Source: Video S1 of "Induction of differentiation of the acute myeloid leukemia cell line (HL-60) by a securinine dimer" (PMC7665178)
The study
The authors treat the human acute myeloid leukemia line HL60, which grows in suspension mainly as promyelocytes, with SN3-L6, a synthetic dimeric derivative of the plant alkaloid securinine. They test its effects on cell shape, proliferation, DNA content, surface markers and survival.

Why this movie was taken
It accompanies still images of HL60 cells kept in different concentrations of SN3-L6 for days to weeks, and follows the shape of living cells continuously. According to the text, the cells were at day 7 in 15 µM SN3-L6; the file's own caption gives neither dose nor day. It was captured on a Leica live cell workstation. The image is a single greyscale field that looks like transmitted light; no fluorescent marker is mentioned. There is no untreated control panel. Frame interval, total duration and scale are not given, and no clock or scale bar is visible in the frames supplied. The file has 200 frames, only about 54 distinct, so many are repeats.

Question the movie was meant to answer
Do the shape, contents and surroundings of SN3-L6-treated HL60 cells change over the recording, and if so how?

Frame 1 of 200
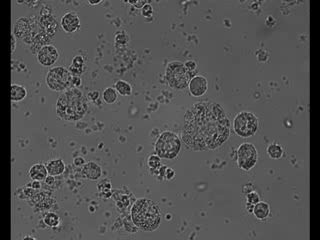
HL60 cells are leukemic promyelocytes, blocked partway along the granulocyte path. In ordinary culture they float singly as fairly uniform round cells, copying their DNA once and dividing once per cycle. They can still be pushed toward other myeloid fates by drugs: securinine, the parent compound, drives them toward monocytes (PMC3123298). The experiment asks what a week in the dimer SN3-L6 does to that routine of growth, division, differentiation and survival.

Here the population has lost its uniformity. The smallest intact round cells sit beside cells about twice as wide, and one giant, next to several mid-sized cells, is nearly three and a half times as wide. A cell that large probably kept growing without completing division, perhaps becoming polyploid as megakaryocytes do, but fusion or swelling before death could also enlarge it. Transmitted light does not resolve its nuclei or DNA content. Its coarse granular interior and faint edge suggest a spread or swollen cell, whereas many neighbours keep a crisp, refractile rim.

Other cells appear to be dying: knobbly clusters look like apoptotic fragmentation. Rimless granular patches could be collapsed remains, but a living cell spread flat on the substrate would lose its rim too. The many small particles between cells could be apoptotic bodies, shed vesicles or platelet-like fragments; shape alone cannot decide, and there is no untreated control for comparison.

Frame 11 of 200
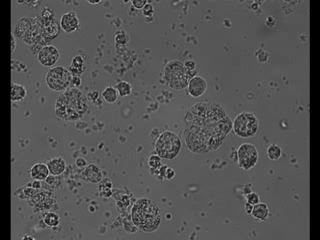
The giant cell is remodelling its cortex, which weakens the earlier suggestion that it might simply be swelling before death. It began nearly round, then drew out a blunt point toward the round cell beside it until the two met. Since then its opposite side has become indented and lobed, with a thin, clear, angular margin at one shoulder, and its granules have shifted along with the outline. Actin assembly and uneven myosin contraction probably drive this, as in other spreading or crawling myeloid cells. Adhesion to the neighbour could also hold or pull the tip, although that cell stays round and hardly moves. Both boundaries remain visible, so this is contact, not fusion.

One small cell in a touching pair has become angular, probably from blebbing or contraction. In the granular cluster farthest from the giant, one part that looked like rimless remains gains a smooth, curved, clear margin around a mottled centre. At least one cell there is therefore probably alive and spreading on the substrate. The other granular mass, beside a chain of small cells, stays unchanged, as inert remains would. No cell divides, and nothing yet shows the giant shedding fragments.

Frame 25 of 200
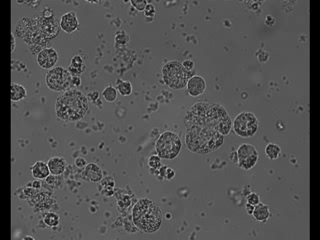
The giant cell keeps reshaping its cortex, turning the pointed tip into a broad, rounded lobe. The tip blunts first. Then a notch cuts in beneath the new lobe, roughly opposite the older indentation, leaving the cell two-lobed with its granules spread through both parts. The neighbour stays round and in place while the tip rounds off, so a steady pull from that contact is a less likely cause. Local actomyosin contraction, squeezing cytoplasm into weaker stretches of cortex, fits better. The paired notches could be a cleavage furrow, perhaps one that will fail, or the boundary of two closely pressed cells, but no daughters separate and the nuclei cannot be seen.

The angular small cell becomes rounder again apart from a short projection, so most of its deformation was reversible, while another small cell near the giant becomes more irregular. The spreading cell in the granular cluster keeps its clear margin as that margin shifts outward toward a blunt corner, which supports a living, motile cell there rather than continuing breakdown.

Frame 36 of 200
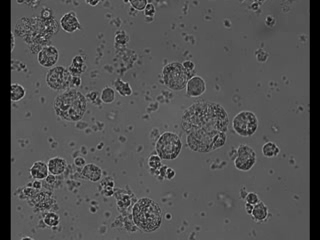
The giant cell keeps redistributing its cytoplasm and draws back from its round neighbour, opening a clear gap while both stay intact, so their contact was temporary. The lobe that faced the neighbour is absorbed into a rounder upper half, and the notch beneath it becomes shallower. A furrow heading for division should deepen, so this weakens the cleavage reading, though a failing furrow remains possible. Relaxing cortical tension there, with contraction shifting elsewhere, fits better. Meanwhile a dark oblique cleft sharpens in the lower half and marks off a wedge of granular cytoplasm that stays attached. It is probably a membrane fold or the base of a bulge, but a smaller cell pressed against the giant would look similar.

Other cells also deform: the one below the round neighbour becomes indented on one side, and a small cell beyond it grows a blunt point, then partly retracts it. The small cell of the touching pair turns jagged again, so its earlier rounding did not last. The spreading cell in the granular cluster first stretches into an angular sheet pointing at the isolated round cell, then loses its crisp margin, probably because its edge has become too thin to refract strongly. No cell divides.

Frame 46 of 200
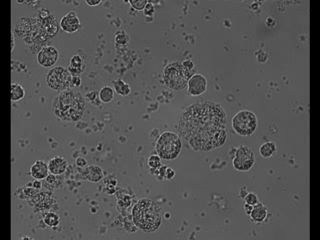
The giant cell relaxes into one broad, nearly round body, so its two-lobed shape was reversible. The notches fill in and the oblique cleft shortens to a small dark patch, mostly in one quick step, before the outline rounds more slowly. Local actomyosin tension has probably eased, letting cytoplasm flow back and the membrane fold open. No separate cell emerges from the wedge, which favours a fold or bulge over a pressed-on neighbour, though a small cell could have slipped over or under it. A furrow regressing after failed cytokinesis would also look like this and would leave extra DNA in one cell, but the nuclei remain hidden.

Smaller cells also reverse their deformations: the one that grew a blunt point elongates, then becomes more compact, and the jagged cell of the touching pair smooths. The spreading cell in the granular cluster regains a crisp, curved margin, probably by drawing its thin edge back in and thickening it. Bodies next to it keep their sharpness throughout, so a focus change alone is unlikely. No cell divides.

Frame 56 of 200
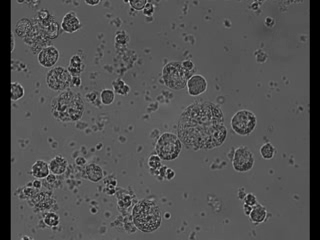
The giant cell keeps shifting its cytoplasm, now away from the round neighbour it once touched and toward the mid-sized cell on its other side. Its far flank bulges out as a smooth arc with a thin, granule-poor rim and comes to abut that cell, while the angular corner below rounds off. Cortical tension has probably eased on this flank, letting pressure push the membrane out, although actin-driven spreading would look similar. Both outlines stay visible, so nothing indicates fusion.

On the opposite side, a shallow notch again sets off the small lobe holding the dark patch. The return of this boundary in the same place suggests a lasting fold, or a smaller cell lying over or under the giant, so the earlier preference for a simple bulge was too strong.

The indented cell below the round neighbour fills out to a smoother oval, showing that its deformation was also reversible. No cell divides, and the giant sheds no visible fragments.

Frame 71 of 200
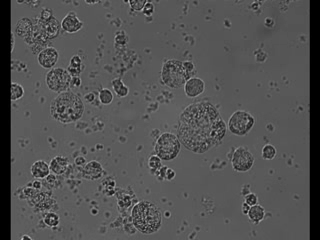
The giant cell again pushes cytoplasm into a new region: its lower end fills out into a broad, tapering bulge, while the flank facing the round neighbour flattens. The small lobe with the dark patch blends into the outline as its notch opens, but the patch stays in place. Shifting cortical tension could do this without any gain in volume. The patch's persistence keeps both a lasting fold and an overlying cell possible.

The round neighbour, until now almost unchanged, becomes angular, draws out a corner on its far side and edges toward the giant. Its own cortex is therefore probably contracting or protruding unevenly, so remodelling is not confined to the largest cell. The small cell beyond it rounds up.

The jagged cell of the touching pair smooths into a two-lobed body, so its knobs were probably blebs that it has reabsorbed. By contrast, the knobbly clusters that looked apoptotic at the start have not changed shape, which fits dead remains. No cell divides or visibly fuses.

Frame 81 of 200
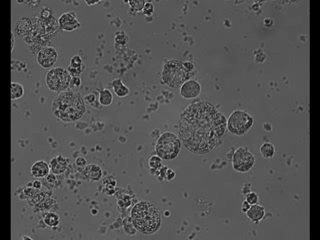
A cell in the chain near the rimless cluster now remodels its cortex the most. It starts nearly round, and its outer margin breaks into a row of small knobs while the rest of its outline stays attached to its neighbours. This looks like membrane blebbing, in which contraction pushes cytoplasm out where the membrane detaches from actin. It could be early apoptosis, but since similar knobs elsewhere smoothed out, it does not yet prove death. A nearby cell in the same chain draws in its ragged edge and becomes smaller and rounder, either by retracting or by losing volume.

The giant's lower end rounds off, and a small lobe bulges again toward the angular neighbour, nearly closing the gap between them. Its dark patch thins late in the interval, as an opening fold would, although a focus change could contribute. The small oval cell beside the two-lobed body elongates, and that body becomes more lopsided. No cell divides or fuses, and the giant's overall size hardly changes, so cytoplasm is being redistributed rather than added.

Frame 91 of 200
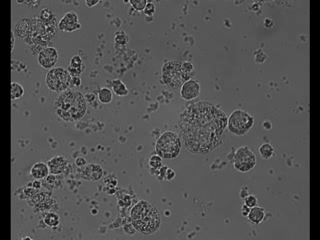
The blebbing cell in the chain trades its coarse knobs for a finer, ragged fringe while its body rounds up, so its blebs are probably being retracted and replaced by smaller ones. It stays whole, which still leaves both reversible blebbing and early apoptosis possible. The cell further along the chain, which had just rounded up, loses its crisp rim and turns granular and faint at the edge, mostly late in the interval. It could be flattening onto the substrate or losing membrane integrity, though a focus change could add to this.

The large cell with dark inclusions also remodels: its outline narrows slightly and the inclusions shift and regroup, probably carried by cytoplasmic flow. They could be vacuoles, granule clusters or nuclear lobes.

The giant stays broad and rounded, keeping its lobe against the angular neighbour with both outlines distinct. The two-lobed body becomes more compact and angular, and the small oval cell beside it rounds up again. No cell divides or visibly fuses.

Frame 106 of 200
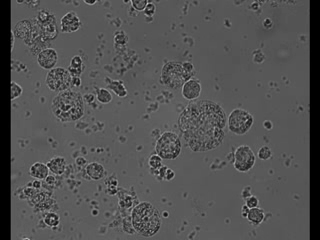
Blebbing in the chain near the rimless remains is reversed only briefly. The ragged cell draws in its fringe and becomes compact and nearly round, probably as cortical actin reassembles under the blebs and myosin pulls them back. It then pushes out a dark knob where it meets its neighbour and turns irregular again, so its cortex is still active. The cell further along the chain regains a clear rim and round outline, so my suggestion that it was losing membrane integrity now looks unlikely. Retraction after brief flattening, or a focus change, fits better. Neither change proves long-term survival.

The giant becomes two-lobed again: a notch cuts in below its contact with the angular neighbour, where the dark patch lay, and a narrow gap reopens between them. That this site keeps folding suggests a persistent weak or tethered stretch of cortex, though an overlying cell remains possible. No daughters separate.

In the large cell with dark inclusions, the inclusions keep regrouping as its outline rounds, consistent with cytoplasmic flow. Late on, the formerly two-lobed body draws out a long extension, so small cells remain contractile or protrusive too.

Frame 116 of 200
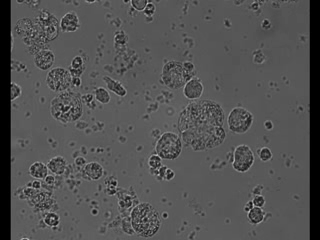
The giant cell tightens its waist: the notch facing the angular neighbour sharpens, and a second one opposite extends inward as a clear line. Paired indentations could come from a contracting cortical band or a failing cleavage furrow, but no daughters separate. Beside the first notch, the dark patch grows into a small, rounded, outlined profile. That favours a distinct compartment, such as a vacuole or an overlying or engulfed cell, more than my earlier opening fold, although a curled bulge could look similar.

The formerly two-lobed body passes from ragged to spindle-shaped, then becomes a smooth rod. Its long extension has been absorbed into a polarised whole-cell shape, probably by cortical actin reorganisation, so the body still seems mechanically active rather than simply fragmenting.

The cell below the angular neighbour becomes indented again, so its cortex deforms repeatedly. In the lower cluster, a small cell and its satellite bodies shift around their larger partner yet stay attached, suggesting adhesion with passive drift or weak motility. No cell divides.

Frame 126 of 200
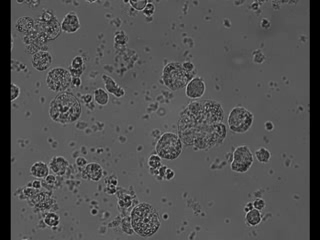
The giant cell relaxes part of its waist: the line running inward from the flank away from the angular neighbour fades, and the outline there smooths, while the opposite notch persists above a lobe bulging toward that neighbour. A cleavage furrow should have kept narrowing, so a transient cortical contraction or fold now fits better, although a regressing furrow is still possible. The small rounded profile merges visually into this lobe, which weakens the earlier case for a distinct compartment.

In the granular cluster, the spreading cell widens into a broad, smooth-edged sheet that reaches toward the isolated round cell, probably by actin-driven protrusion. The large cell with dark inclusions gains a smooth, clear upper rim while its inclusions stay bunched centrally. Cytoplasm has probably pushed out an evenly curved margin there, though a focus shift could sharpen it.

Smaller cells contract unevenly. The rod pinches into an irregular, waisted body, so its smooth polarised shape was brief. The small cell beyond the indented one turns from round to knobbly and moves closer to it, probably by blebbing, which does not itself prove apoptosis. No daughters separate.

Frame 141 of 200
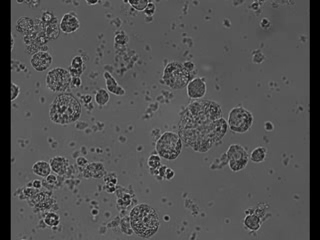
The giant cell pushes its lobe up to the angular neighbour beneath a sharper notch, and its lower end draws out a blunt bulge. Contraction around the notch probably squeezes cytoplasm into softer stretches of cortex, since the two cells keep separate outlines and the giant sheds no fragments.

In the lower cluster, a small cell seems to dissolve into granules, but it is more likely leaving the focal plane than dying. The cell and the knobbly clump attached to it fade together while the larger partner keeps its crisp rim. The clump then reappears as bright instead of dark dots, a contrast reversal expected from a change of height. The cluster also turns as a unit meanwhile, so the small cell has probably been tipped. Rupture would blur its outline too, so its fate is open. The partner becomes indented where they touch but remains intact.

A cell in the chain flattens, loses its rim and turns granular, though an earlier rim loss there reversed. The cell below the angular neighbour shifts toward a strand of particles and comes to abut it, which could be adhesion, attempted uptake or chance contact. The knobbly cell beyond it smooths, so its blebbing was reversible, and the pinched body becomes a smoother, tapered rod again. No cell divides.

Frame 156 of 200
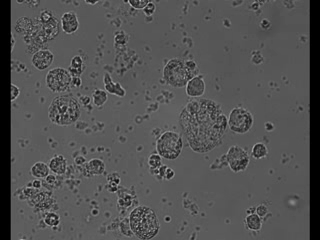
The small cell in the lower cluster did not rupture: it returns as a compact, outlined round body beside its larger partner. For most of the interval the cell stays faint and its attached clump stays bright-dotted; then the cell's outline and the clump's darker dots begin to recover together. That is the order expected as both come back toward the focal plane, so heavy blebbing or breakup need not be invoked. The rimless cell in the chain also regains a round outline late on, while bodies beside it stay sharp throughout, so it probably flattened and then retracted. Loss of a rim is therefore a poor sign of death here.

The giant reabsorbs its lobe. The notch stays sharp at first, then opens until only a small bump with a dark patch remains, and the lower bulge rounds off into a smooth egg shape. This again fits local cortical relaxation, not cytokinesis.

The rod bends and sprouts a side bump, and the small cell beyond the indented one rounds, then turns knobbly. No cell divides.

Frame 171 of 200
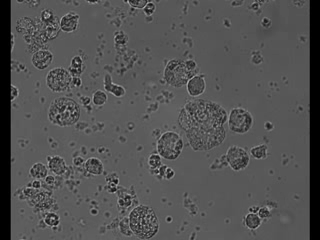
The giant cell contracts around its middle again. The small bump with the dark patch first sinks into a nearly smooth flank, then a notch forms at that site and a shallower one opposite, leaving a broad upper part and a smaller lower lobe. The patch disappears before the new notch forms, which suggests the two are recurring folds of one stretch of cortex more than a lasting enclosed body. A local actomyosin band probably tightens there. A failing cleavage furrow remains possible, but this waist has relaxed before and no daughters separate.

The small cell beyond the once-indented one draws out a point, then becomes angular and wedge-shaped, so its cortex is contracting or protruding unevenly. The bent rod smooths into a rounded body with a narrow arm, while the small cell beside it rounds up.

In the lower cluster, the small cell gains a sharper outline, and the clump on its outer side darkens into granules as both move back toward focus. The clump lies on the same side of the cell as before it faded, so it is probably the old attached material, not newly shed granules. No cell divides.

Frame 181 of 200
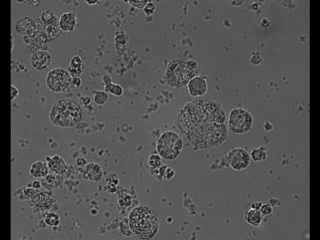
The giant cell deepens the waist that began in the last interval. The notch facing the angular neighbour cuts further in and ends in a dark streak, while the lobe below it rounds out toward that neighbour. The dark patch returns as the notch deepens, which supports a recurring cortical fold, probably drawn in by local actomyosin, rather than a lasting enclosed body. The cleft crosses only part of the cell and no daughters separate, so it does not show cytokinesis.

The wedge-shaped small cell first breaks into knobs, then becomes a compact, ragged body close to its rounding neighbour. Blebbing has probably replaced its angular shape; its earlier recovery leaves death unproven.

In the lower cluster, the small cell regains a crisp rim and the clump attached to it sharpens into a knobbly body, completing their return to focus with both still in place. Their larger partner turns angular, probably by uneven cortical contraction. The cell in the chain loses its crisp rim again, a sign that has reversed before.

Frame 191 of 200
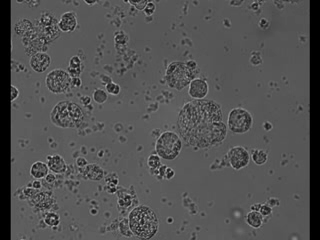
The giant cell stops tightening its waist, again arguing against a division furrow. The notch facing the angular neighbour stays, but the cleft running inward from it shortens, while the flank above draws back and the lobe below becomes a smaller, outlined bump. Contraction has probably shifted to the upper flank, with cytoplasm bulging through a softer stretch of cortex. No daughters separate.

The ragged small cell beyond the once-indented one smooths into a nearly round body with a short fringe, so it has again reversed most of its blebbing. In the lower cluster, the angular larger partner also rounds up.

Late in the interval, the body with the narrow arm becomes compact and two-lobed, leaving a faint granular remnant where the arm was. It may have retracted the arm or shed part of it; the remnant makes this a candidate for fragment release, but a thin connection or focus change could mislead. The chain cell flattens or spreads further, still without a clear rim.

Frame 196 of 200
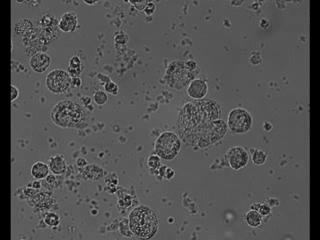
The giant cell pushes more cytoplasm into the lobe beneath its notch. The lobe grows into a smooth, clearly rimmed bulge toward the angular neighbour, while the flank above it draws in further. Contraction has probably stayed on the upper flank and inflated a softer stretch of cortex, a continuation of the last interval. The cleft is sharp at the margin but does not cross the cell, and no daughters separate.

The compact two-lobed body becomes more ragged, and the faint granular remnant beside it now looks elongated and joined to it. That weakens my suggestion of fragment release, since an arm still attached but thin or out of focus would look the same.

The small cell beyond the once-indented one roughens again and puts out a short blebby projection, so its smoothing was brief. In the chain, a cell pressed against a round neighbour loses its marginal knobs, probably by reabsorbing blebs, while the rimless cell stays granular and flat.

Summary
SN3-L6-treated HL60 cells form a very uneven population in which the living cells mainly remodel their cortex, rather than visibly grow or divide. At frame 1, one giant cell about three and a half times as wide as the smallest, mid-sized and small cells, granular masses and many particles are already present. The giant draws out a lobe and notches by frame 25, rounds up by 46, becomes two-lobed at 106, relaxes by 156 and notches again at 171–196. Its outline area stays within about 10% of its mean, so cytoplasm is redistributed, probably by shifting actomyosin tension.

Smaller cells bleb, elongate and round up repeatedly. The jagged cell of the touching pair becomes two-lobed by 71, a rod at 116 and 141, a rod with a side bump by 156, then a compact body with a faint attached arm by 196. In one granular cluster, a cell that first looks like collapsed remains repeatedly spreads and retracts a thin, clear margin (6–21, 26–46, 116–131). Other knobbly clusters and the granular mass beside the chain hardly change all movie, as dead remains would. In the lower cluster, a small cell fades at 131–151 and returns by 156–181, because it leaves and re-enters focus. No cell completes division or fusion in these frames. The file holds only about 40 separate time points and carries no clock, so real durations and speeds are unknown.

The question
The movie answers this partly. Shape clearly changes: the giant alternates between rounded and notched (46, 106, 156, 196), and small cells deform and recover (46–156). Contents change less certainly. Inclusions regroup in the large dark-inclusion cell (91–106), and the giant's dark patch comes and goes, but focus contributes and nuclei are unresolved. Surroundings change locally: contacts open and close, and one cell moves up to a strand of particles (126–141), while most particles and remains persist. The granules that seem to scatter and gather in the lower cluster (131–181) are one attached clump changing focus. Release of fragments is not established, and no cell is clearly seen to die. Without an untreated control, dose series or DNA marker, the movie cannot attribute these changes to SN3-L6 or show polyploidy, differentiation or death.

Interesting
1. The giant repeatedly notches at nearly the same flank (25, 106, 171–196) without separating daughters. This could be a persistent weak or tethered stretch of cortex, a failing furrow, or an overlying cell. Recurrence is well supported; the cause is uncertain. Live DNA, membrane, myosin and anillin markers with z-stacks would separate these.

2. Cells that look dead in a single frame may not be. Blebs and lost rims often reverse (91–106, 141–156), a rimless patch contains a spreading cell (6–46, 116–131), and an apparent breakup is a focus effect (131–181). Spreading would fit the monocytic differentiation that securinine induces in HL-60 cells (PMC3123298), but that is a guess for this dimer. Annexin V, a caspase reporter and a membrane-impermeant dye with z-stacks would test survival; CD14 and CD11b staining would test the fate.

3. The small body that becomes a rod (116, 141), then forms an arm (171–196), may be a motile cell, or a cell fragment that retains a working cortex. Its shape changes are clear; its nature is a guess. Nuclear dye, an actin reporter and CD41/CD11b staining, with untreated controls, would distinguish these.

